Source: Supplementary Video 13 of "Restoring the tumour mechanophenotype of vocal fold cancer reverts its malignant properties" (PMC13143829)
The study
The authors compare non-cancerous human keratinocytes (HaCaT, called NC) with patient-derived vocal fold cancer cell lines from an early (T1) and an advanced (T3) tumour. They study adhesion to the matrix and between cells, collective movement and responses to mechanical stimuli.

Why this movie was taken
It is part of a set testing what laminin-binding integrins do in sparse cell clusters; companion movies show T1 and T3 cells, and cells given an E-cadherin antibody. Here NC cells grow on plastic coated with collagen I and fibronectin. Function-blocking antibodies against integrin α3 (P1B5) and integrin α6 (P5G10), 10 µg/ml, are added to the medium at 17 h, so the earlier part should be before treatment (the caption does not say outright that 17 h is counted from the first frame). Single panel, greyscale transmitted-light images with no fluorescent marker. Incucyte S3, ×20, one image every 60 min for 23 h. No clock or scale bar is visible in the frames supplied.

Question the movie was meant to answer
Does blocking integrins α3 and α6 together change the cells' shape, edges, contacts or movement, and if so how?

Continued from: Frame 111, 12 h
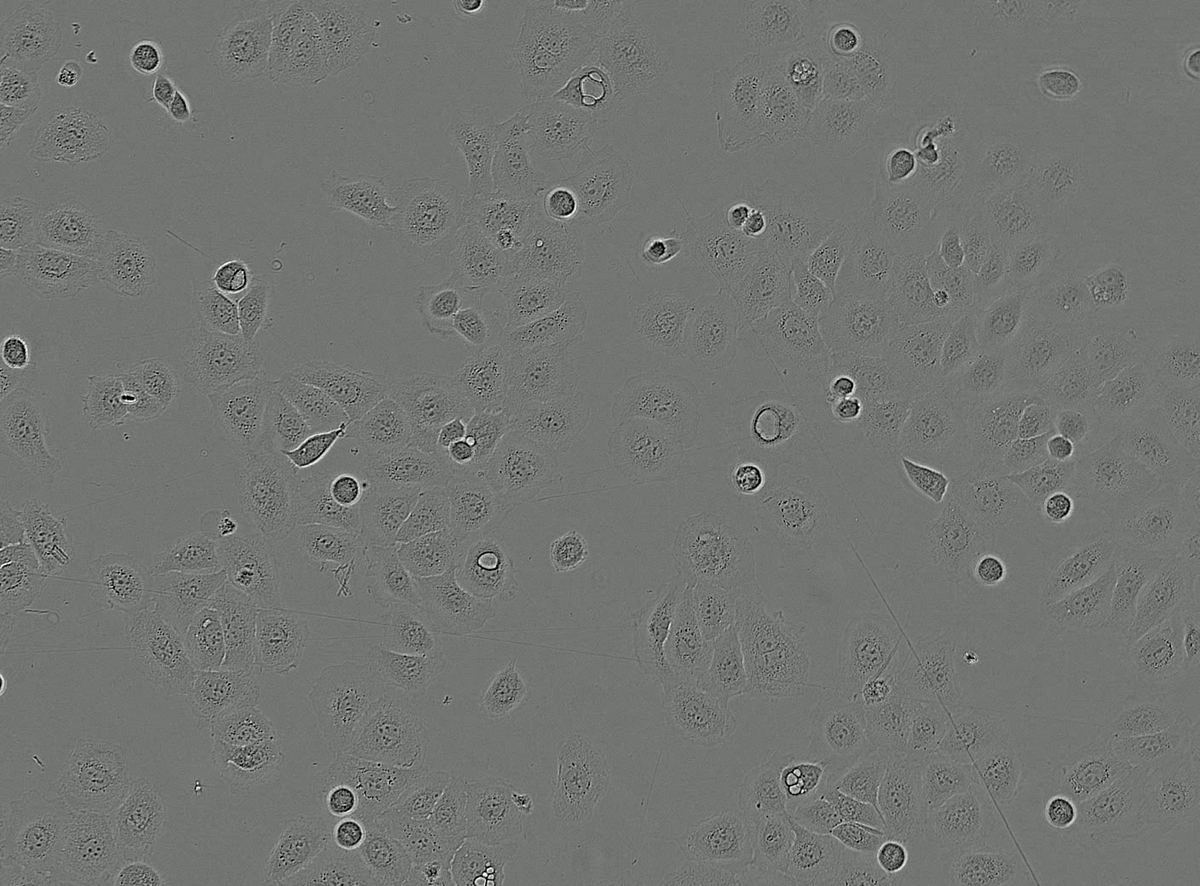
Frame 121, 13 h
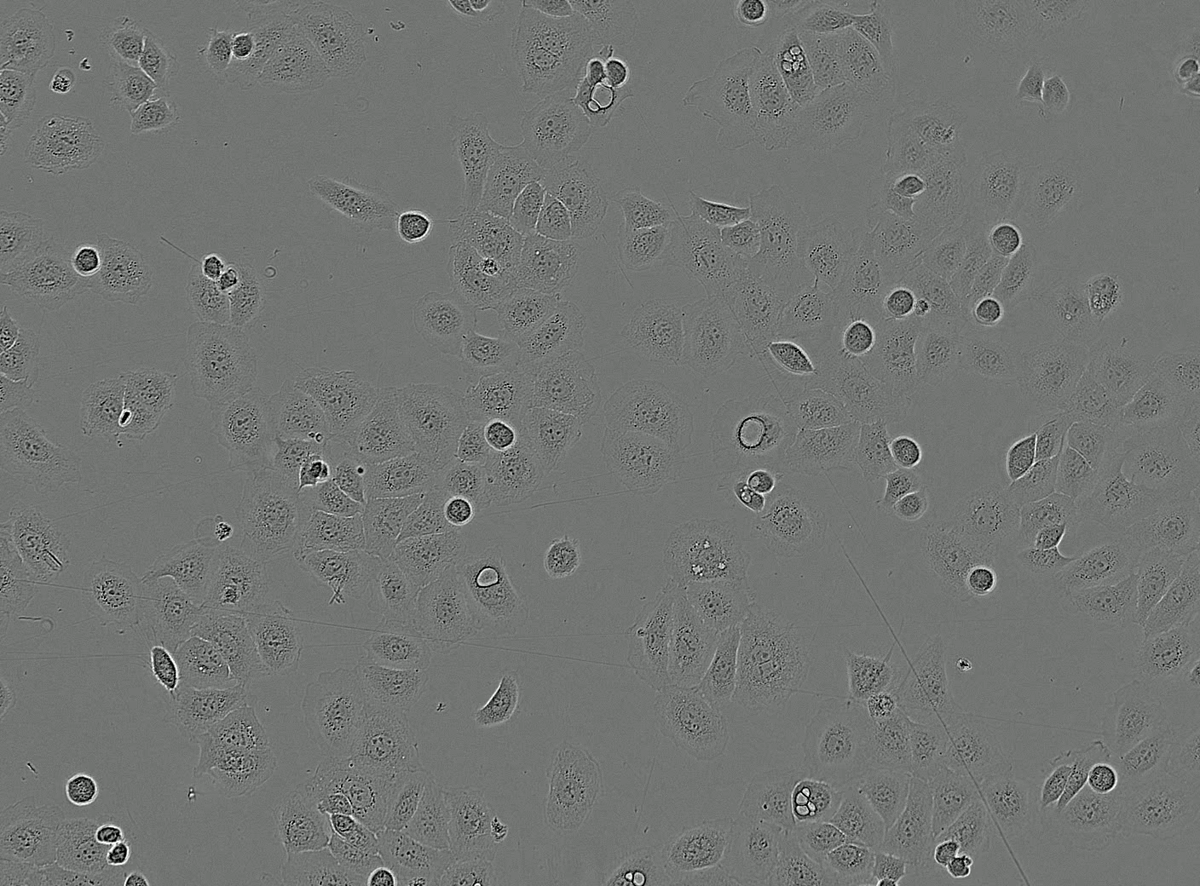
The keratinocytes are still in a brisk round of division, expected to be before antibody: daughters re-grip and spread as neighbours release. In the left-hand pair, the rounded vacuolated cell is now two compact bodies, which supports mitosis. At the upper left, a sphere and the small pair beside it are replaced by four flattening cells. Two spheres at the left edge of the right-hand crowd become broad, flat cells meeting at a straight border, so adhesion and junction formation can both be restored within an hour.

New spheres appear nearby, some fringed by thin threads that are probably retraction fibres, matrix anchors retained through mitosis. An angular, contracted cell there seems to have been replaced by two small discs, so the bright-edged spindles I attributed to tension may often be entering mitosis.

The upper-right blebbed body has given way to compact and flatter cells, favouring division over death. Right of the central cluster, a heavily vacuolated cell that had rounded by 12 h is now two compact cells, each carrying small vacuoles: vacuolated cells can divide and share out their vacuoles. A vacuolated upper-central cell is now a cluster of round bodies; division or cell-in-cell release remains possible.

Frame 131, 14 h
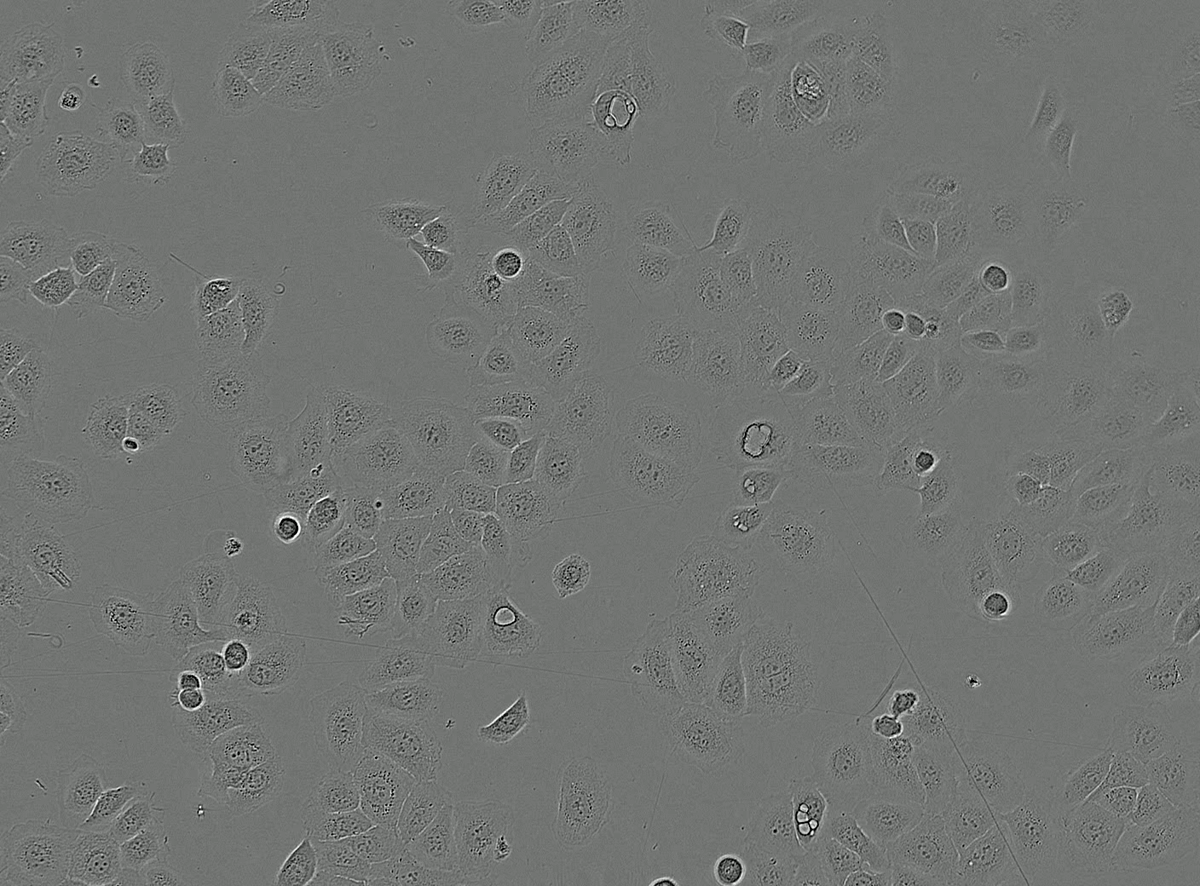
The keratinocytes are completing another wave of division, still expected to be before antibody, and most daughters re-grip within the hour. Two spheres in the left-central island are replaced by thin cells wedged among neighbours with sharp borders, so newborn cells rejoin the sheet quickly. The bright-edged spindle at its lower-left margin is now a pair of compact, thread-fringed bodies, supporting mitotic entry rather than simple contraction. At the left edge, daughters fill the space between two discs and extend the group. The isolated sphere near the upper centre also yields two spreading cells, touching the elongated neighbour, so division itself can build contacts.

In the left-hand pair, the two compact bodies are replaced by what looks like one small granular cell with a bright crescent at its outer edge and no obvious large vacuole, so my 13 h mitosis reading weakens; failed cytokinesis, cell-in-cell uptake or overlap are possible. A blebbed body in the left-central island gives way to a bright-edged cell and a sphere at the margin: division or extrusion remains unresolved. Fewer spheres remain, so this division burst may be easing before 17 h.

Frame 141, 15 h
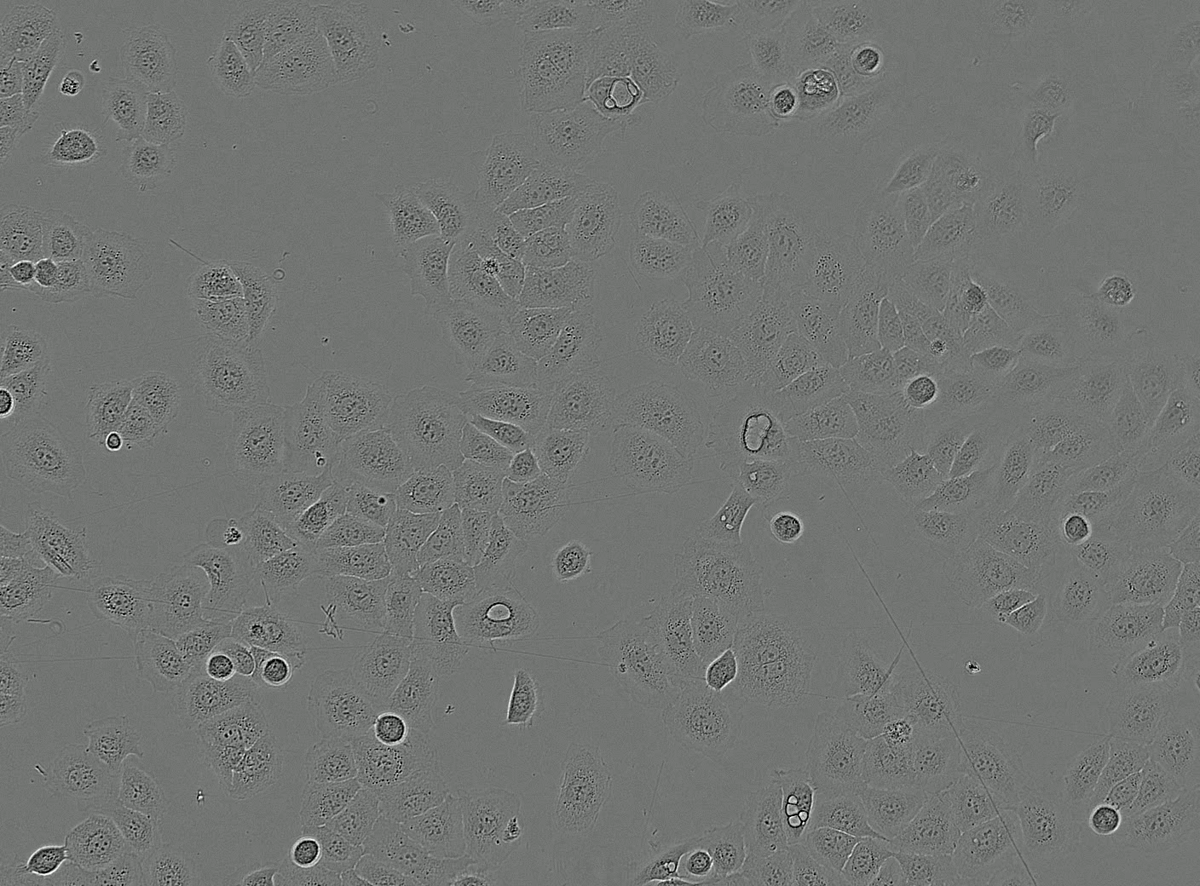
These keratinocytes have not slowed their divisions, so my 14 h suggestion that the burst was easing was wrong: as the last wave re-grips, many new spheres appear, still before the expected antibody addition. Below the left-central island, the thread-fringed pair is replaced by two flat, adjoining cells and the neighbouring sphere by two thin ones, while two well-spread cells beside them round up, probably for mitosis. A broad cell farther down the island also rounds within the hour.

The sphere at that island's margin gives way to two flat cells sharing a sharp border, which favours division over extrusion. They lie against the island and extend it toward the group below, so daughters spread into free matrix while keeping cell contacts.

The angular vacuolated cell beside the island fills out into a broad disc, so a large vacuole does not prevent spreading. Substrate adhesion is therefore still intact and quickly rebuilt, with no general retraction.

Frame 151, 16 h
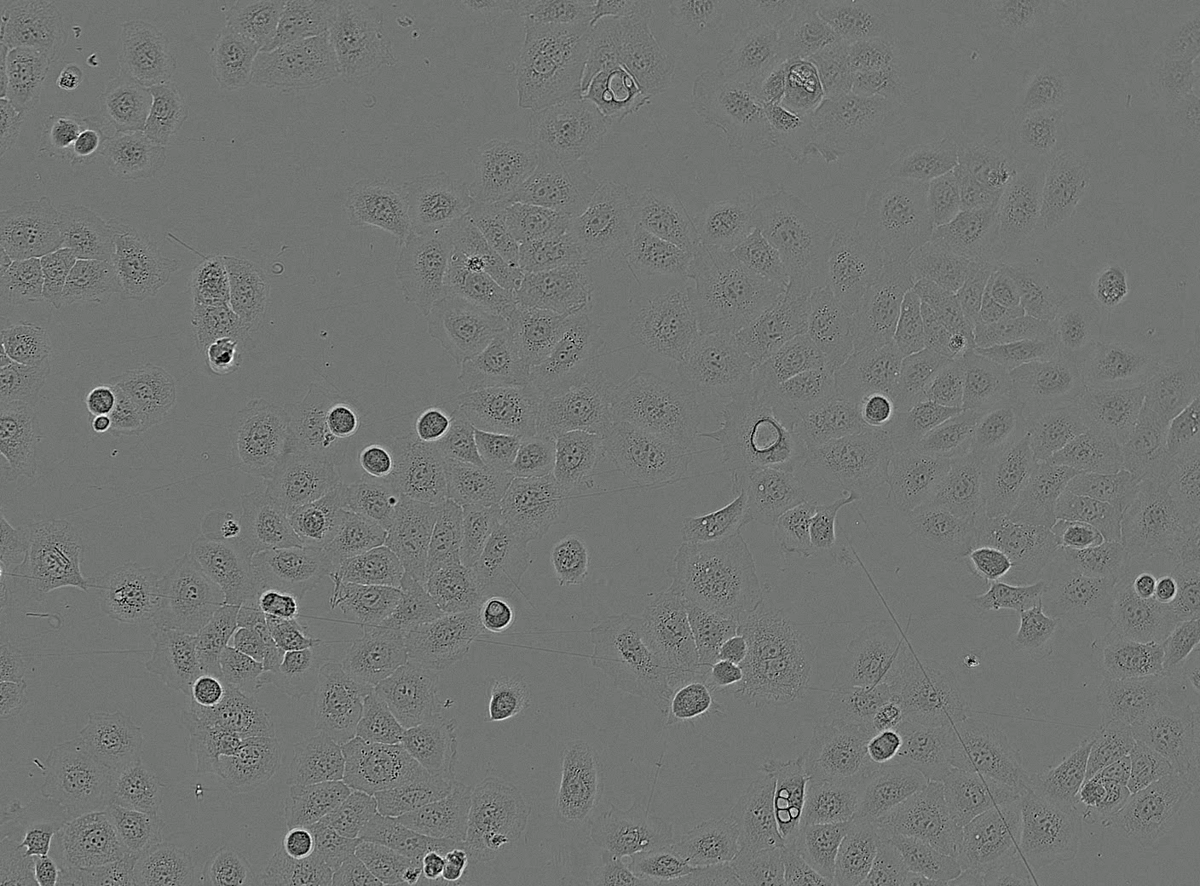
The keratinocytes are still cycling their substrate grip through division in what should be the last untreated image. At the upper edge of the left-central island, three new spheres appear among cells that were flat at 15 h, probably entering mitosis. The vacuolated cell that had filled out beside the island has also rounded with its vacuole inside, so its spreading was brief, whether this is mitosis or detachment. The spheres lower in the island are replaced by small, flat cells with sharp, angular borders, and the one beneath by broader neighbours, so grip and cell contacts still recover within an hour. Near the upper left, a compact cell becomes two touching bodies.

The isolated bright-edged spindle below the island instead pushes a lamella out of one side, so such contraction does not always precede division. A bright, irregular body at the base of the left-hand pair could be dividing or dying. The baseline for 17 h is therefore frequent rounding with prompt respreading.

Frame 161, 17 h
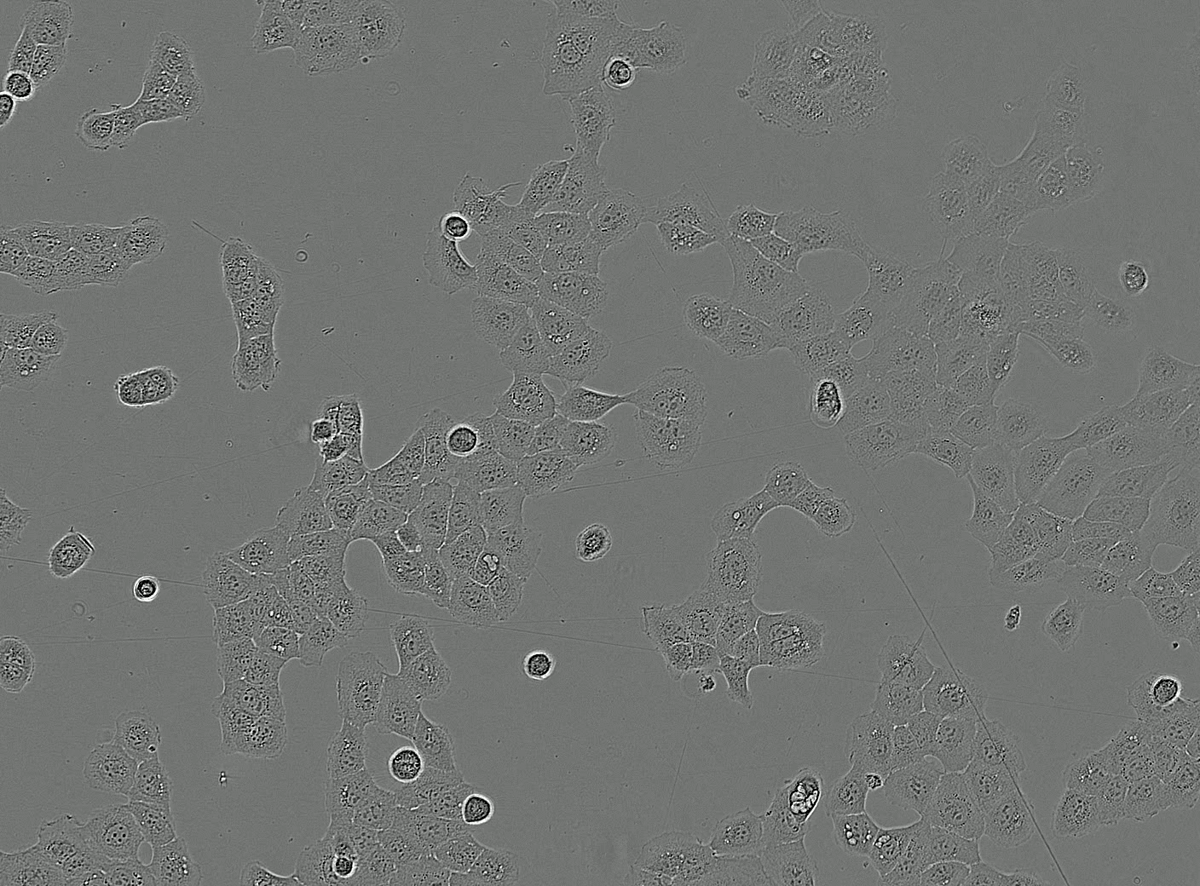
The keratinocytes have abruptly withdrawn their lamellae and drawn together into compact islands and cords, the widespread retraction the baseline lacked. Loose bodies between cells have vanished, consistent with a change of medium, so this is probably the first image with antibody, though the gap from the previous image may not be exactly an hour. The cell-covered area falls from about 69% to 58% of the field, and smooth concave arcs now span cells that were part of a flatter sheet. Some edge sharpness is optical, because companion movies become crisper at this step too. Isolated cells also lose spread: a broad disc left of the left-central island and the bright-edged spindle below it now appear as spheres. Neighbours are therefore not needed for retraction, and substrate grip has probably weakened.

NC cells given an E-cadherin antibody stay broad at the same step, although that antibody could itself prevent compaction, while T3 sheets given α3/α6 antibodies also contract. This favours α3/α6 blockade over handling alone. Keratinocytes with both integrins blocked cannot attach to purified laminin-332 (PMC3341393).

Neighbours mostly remain joined along bright borders, so cell-cell adhesion outlasts spreading, and junctional tension probably pulls margins inward. Most cells stay attached, presumably through collagen and fibronectin receptors. The bright body beneath the left-hand pair is replaced by flat cells, making death less likely.

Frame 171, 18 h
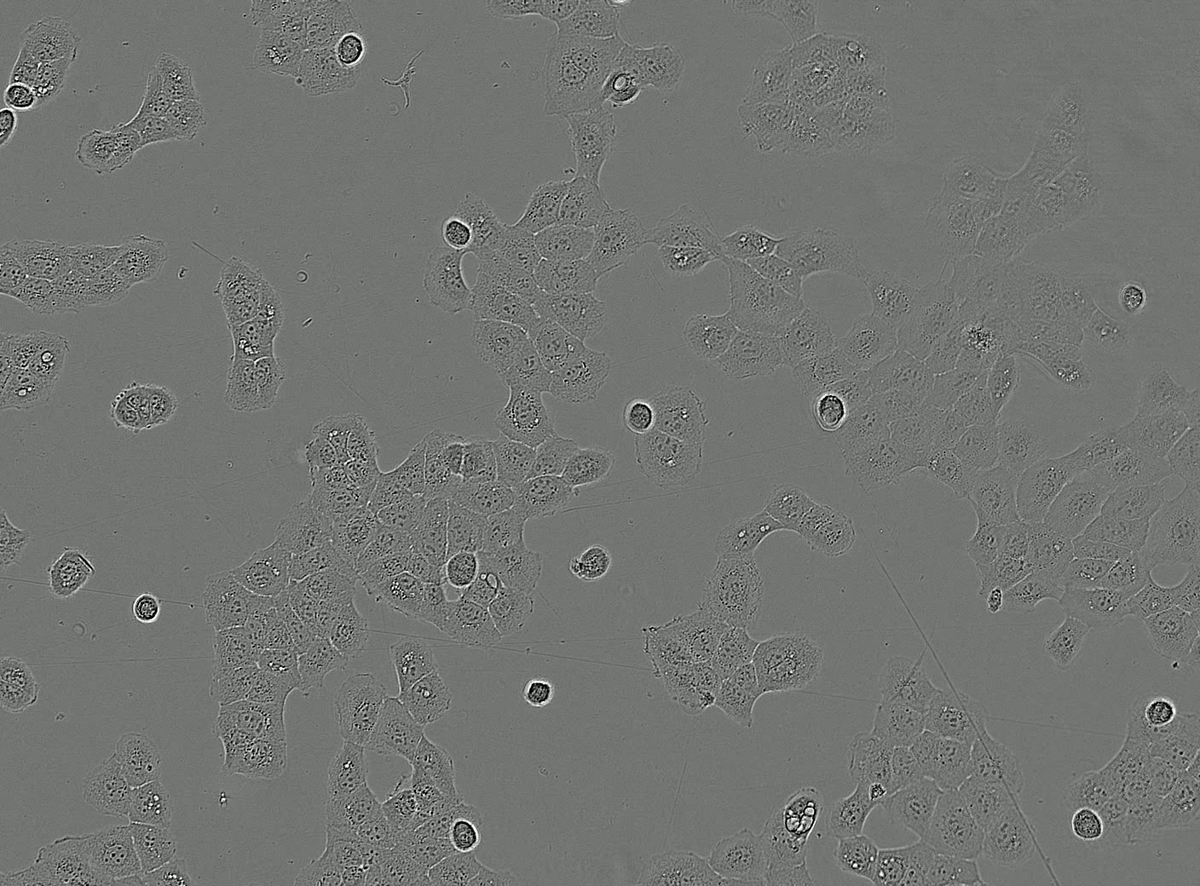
The keratinocytes have stopped retracting and are settling into cohesive islands, with cell-covered area almost unchanged at about 56% of the field, so the collapse seen at 17 h looks like a rapid step rather than progressive detachment. Wide lamellae have not returned at most free margins. However, the compact cells at the top of the left-central island flatten into it, and its deep, smooth bay narrows to a notch with a slightly ragged edge as cells on either side close in. Some protrusion and matrix grip therefore persist, probably through collagen and fibronectin receptors, while tension on junctions keeps neighbours together.

Division also continues: the sphere near that island's upper edge is replaced by two adjoining cells with a bright border, and new spheres appear elsewhere, probably entering mitosis. If the antibodies are acting, daughters within islands can still re-spread without full α3/α6 function, so the failed respreading I proposed as a test is not general. It may apply to the two isolated spheres, left of and below the island: one was a broad disc at 16 h and the other a bright-edged spindle, and neither has divided or respread. Lost substrate grip, without neighbours to hold them, is a likely reason, though mitotic arrest or death remains possible.

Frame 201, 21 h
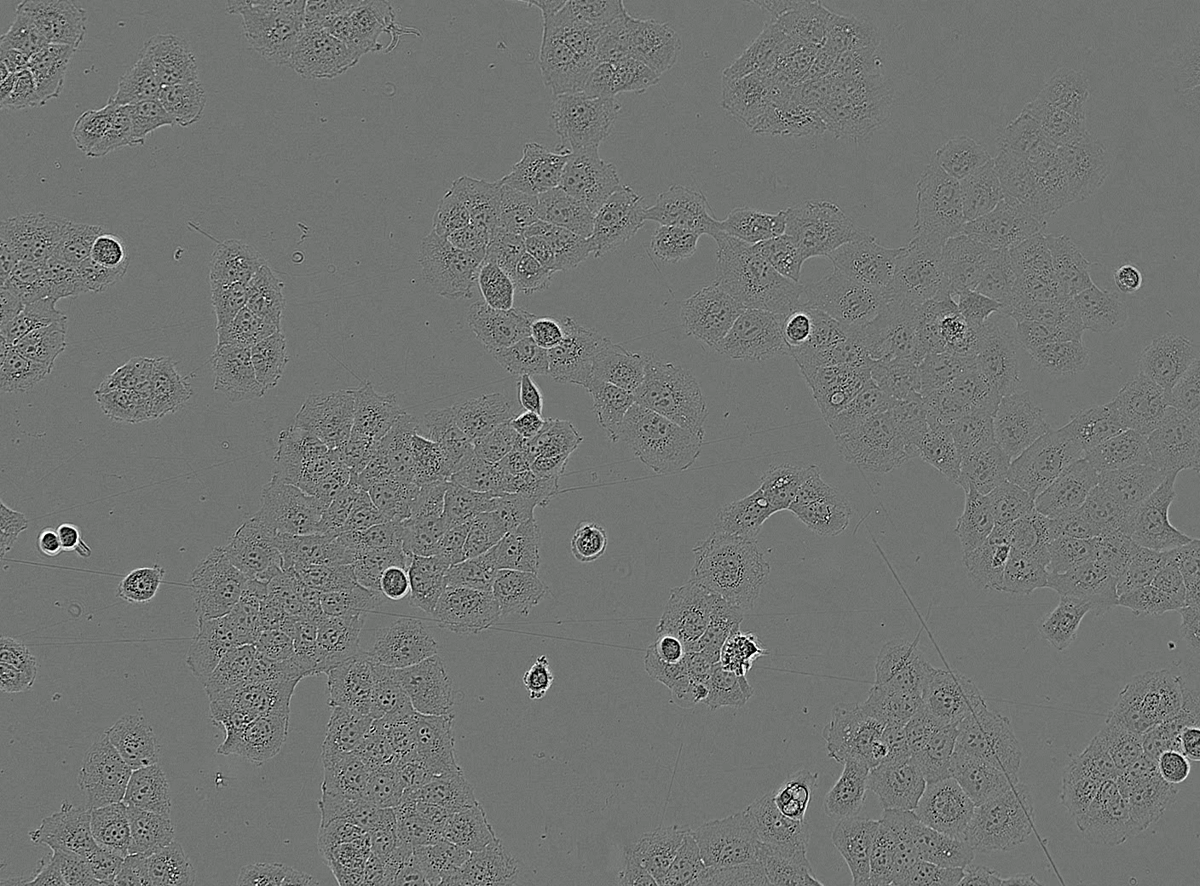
The keratinocytes are re-spreading and rejoining, so the collapse at 17 h is at least partly reversible. Free margins regain thin, ragged lamellae, cell-covered area rises to about 61%, the left-central island fills its notch by 19 h and later meets the group below, and the two left-edge islands merge. Probably collagen and fibronectin receptors compensate; incomplete blockade is also possible, whereas recovery from handling alone fits less well with the companion NC cells, which did not lose their spread.

Division still reshapes contacts. A sphere on a pair right of that island splits into blebbing daughters at 19 h, which flatten by 20 h; the group then touches the cells above. Conversely, the cell bridging these groups rounds by 20 h, keeping fine threads probably anchored to the matrix, and becomes two compact bodies, opening a gap.

The isolated left sphere partly spreads, so it was not permanently arrested and a single cell can regain some grip without neighbours. The lower one stays round and turns irregular, perhaps dying. In the lower-central cluster, the large spread cell rounds by 20 h and is now a blebbing body that could be dividing or dying.

